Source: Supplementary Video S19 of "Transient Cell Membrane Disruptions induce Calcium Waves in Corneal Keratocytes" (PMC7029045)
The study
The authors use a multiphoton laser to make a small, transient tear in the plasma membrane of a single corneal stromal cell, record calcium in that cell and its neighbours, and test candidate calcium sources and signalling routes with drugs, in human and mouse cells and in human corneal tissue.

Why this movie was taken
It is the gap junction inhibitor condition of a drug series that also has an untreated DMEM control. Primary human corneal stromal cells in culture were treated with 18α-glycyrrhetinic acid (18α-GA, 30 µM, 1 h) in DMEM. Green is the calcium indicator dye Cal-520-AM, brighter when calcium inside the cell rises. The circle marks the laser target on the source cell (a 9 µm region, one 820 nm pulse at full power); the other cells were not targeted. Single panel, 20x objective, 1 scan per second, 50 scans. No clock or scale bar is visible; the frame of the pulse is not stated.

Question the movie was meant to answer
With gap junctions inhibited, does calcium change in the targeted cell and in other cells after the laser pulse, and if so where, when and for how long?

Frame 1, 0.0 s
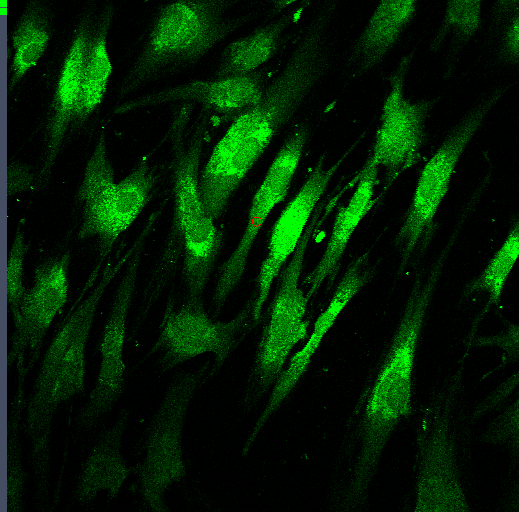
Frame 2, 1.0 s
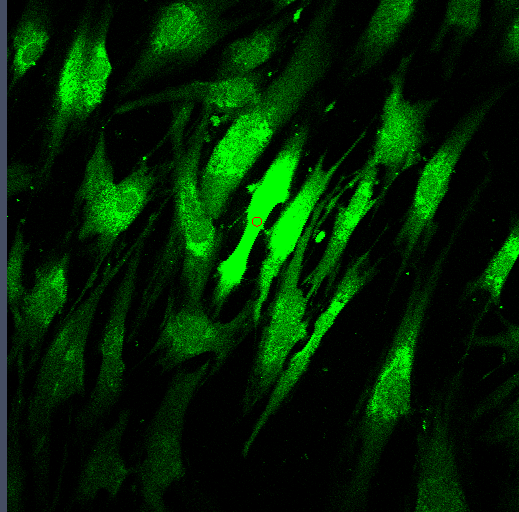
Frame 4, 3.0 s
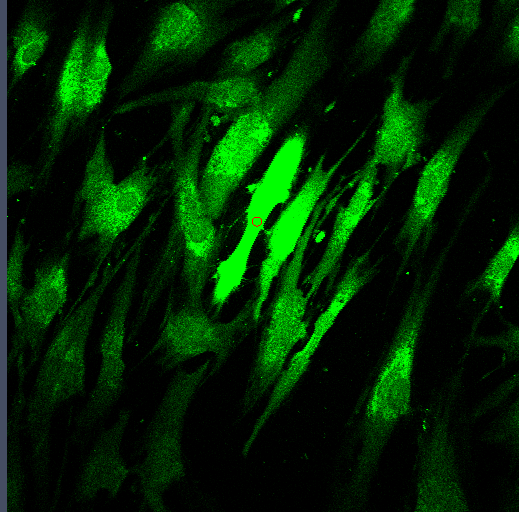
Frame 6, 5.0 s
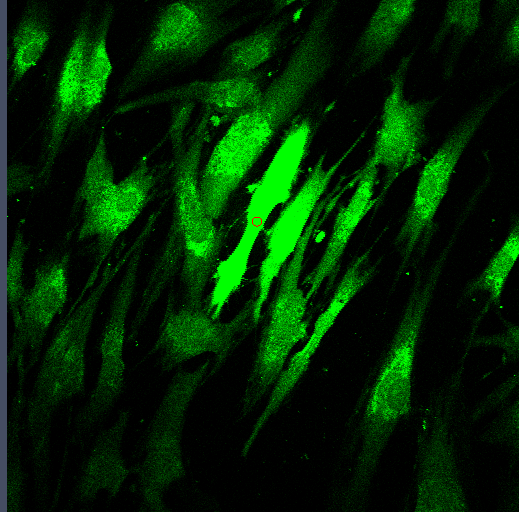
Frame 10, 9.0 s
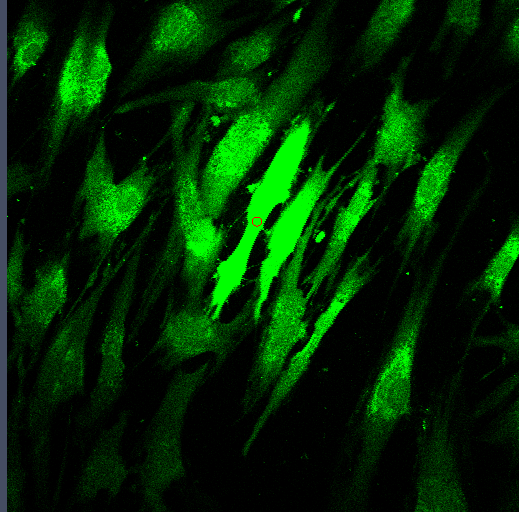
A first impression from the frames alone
Several untargeted cells rise in the same scan as the wound, despite the gap junction inhibitor. Cal-520 steps up in the bright adjacent cell, the broad cell's lower cytoplasm and the pale process (up to about 165 µm away) between the last pre-wound scan and the first post-wound scan, then keeps climbing. Free ATP diffusion (established: seconds for about 50 µm, about 10 s or more for 120 µm) should be too slow. Residual coupling, shared cytoplasm or undissolved contacts, a direct effect of the pulse, or a longer unlabelled gap between the two scans could each explain it (inference). If the interval is truly 1 s, a fast non-diffusive route survives 18α-GA.

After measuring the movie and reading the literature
Neighbours brighten by the first post-wound scan
In one movie, when an eye-stroma cell was wounded by a laser, parts of several unwounded cells up to about 165 µm away were already brighter in the next image despite a gap junction drug, but the authors' own graph of another recording suggests that image comes about 4 seconds later, not 1, and one untreated movie shows the same.

What could not be tested comes first: there are no timestamps for this movie, no pulse on bare glass, and no proof that 18α-GA blocked coupling in this dish. The cause of the fast far response is therefore open.

The observation holds. In the scan after the wound, the adjacent cell's tail rises from 82 to 140, the broad cell's lower cytoplasm from 88 to 124, and the pale process doubles at 163 µm, while a round cell at 108 µm and the dark background stay flat. An automatic count finds 51 of 243 cell-bearing blocks stepping up at 120-165 µm, none stepping down, and none in the same test one scan later. Nothing shifted.

The claim of a route too fast for diffusion depends on the scans being 1 s apart. Methods say 1 scan per second and Fig. 1a labels its stills -1 and 0 s. But Fig. 1b, another recording with the same culture protocol, plots a first interval of about 4 s followed by 1 s steps to about 52.4 s. I infer the same pause here. A rough estimate then lets ATP reach cells 60-100 µm away in time, so the near responses are ordinary.

Nor is the step peculiar to the drug. Untreated S15 shows it (39 of 294 blocks at 120-165 µm). S16 does not show it clearly at that range (5 of 356), and its main wave is late and ordered by distance. It is absent in apyrase S20, calcium-free S2 and BAPTA S5 (0/315, 0/191, 1/165), but source responses there are weaker, so these do not name the carrier. Clear repeat: 1 of 5 movies. The paper already reports that human culture responses persist under 18α-GA, though the drug acts in mouse culture and tissue.

A residue remains. At 120-165 µm, 34 of 47 responding blocks are at half-maximum by the first scan, while cells at 52 and 106 µm get there at frames 10 and 20. Across 214 blocks timing is unrelated to distance (Spearman -0.10); my earlier reversed ordering came from hand-picked regions and is withdrawn. A single uniform ATP front predicts neither. Contacts, long cells, unequal ATP sensitivity or a mechanical jolt remain possible. Two-component waves are known in astrocytes, where a related drug removed both parts.

Verdict: observation confirmed; speed argument weakened by the plotted pause; persistence under the drug already published; the far step is a one-movie lead with one partial match in the control.

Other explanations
1. Fast cell-to-cell route not stopped by 18α-GA (residual coupling, electrical spread): about 20% as contributor to the far step. For: selective structures, immediate plateau in 34/47 far responding blocks, timing unrelated to distance, S15 alike. Against: not clear in S16; block unverified; 4 s is long enough for an intracellular or coupled wave at 20-40 µm/s. Untested.
2. Pale process belongs to the broad cell or another contacted cell, so the signal crosses one contact and runs inside a cell: about 30%, overlaps with 1. For: it visually joins the broad cell. A dark gap separates it from the source tip in this plane. Cell borders are not stained, so ownership is untested.
3. Direct mechanical effect of the pulse: about 15%. For: early and decaying with distance; bright ring at the target in S15. Against: absent in S2, S20, S5, but removing calcium or ATP could also block it and the source response is weaker there, so not decisive.
4. Optical or display artefact: under 5%. Background and intervening cells do not rise, no shift, 0/877 blocks fall. A local focus change favouring thin dim areas is disfavoured: at 120-165 µm dim blocks 41/181 and brighter blocks 10/62 step, and dim blocks beyond 210 µm 0/127.
5. Different receptor sensitivity between cells under one ATP front: about 20%, cannot be separated from 1 or 2 here.

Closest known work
Nearest: PMC7029045 (source, opened): responses persist under 18α-GA in human culture, and Fig. 1b plots early small rises after a 4 s interval. Left as new: only that many far areas have finished rising by the first scan while some closer cells respond 8-20 s later, in one 18α-GA movie and partly in one control.
PMC5640625 (passages opened): astrocytes, fast persistent proximal component (22.6 µm/s) and slow transient ATP component (9.3 µm/s). Same: two kinetic components. Differs: 18β-glycyrrhetinic acid abolished both; persistent part is proximal.
PMC11023258 (passages opened): same group, corneal epithelium; 18α-GA does not reduce the wave. Differs: cell type; no first-scan timing in passages read.
PMC13738708 (abstract text only): laser injury in endothelium, first ring blocked by carbenoxolone, wider wave consistent with ATP diffusion to 197 µm.
PMC9328419 (passages opened): 18β-glycyrrhetinic acid and carbenoxolone act off target on IP3-evoked release.
PMC5769656 (passages opened): wounded MDCK cells signal to neighbours; no fast step in passages read.
PMC3629559 (not opened; abstract opening): instantaneous calcium flash in Drosophila wounds, spread by gap junctions.

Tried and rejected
Halo or gain change: rejected. Lateral drift: none. Reversed distance ordering: my own hand-picked result (-0.77) rejected by the automatic count (-0.10). S16 as a clear repeat of the far step: withdrawn. Clock from the source cell's bright front: unusable, saturation and uneven advance (77, 77, 95, 104 px). Process as the source's own in-plane tip: rejected by the dark gap. Step as specific to 18α-GA: rejected, S15 shows it. First loading script failed. Searches on cavitation and shear found nothing closely matching.

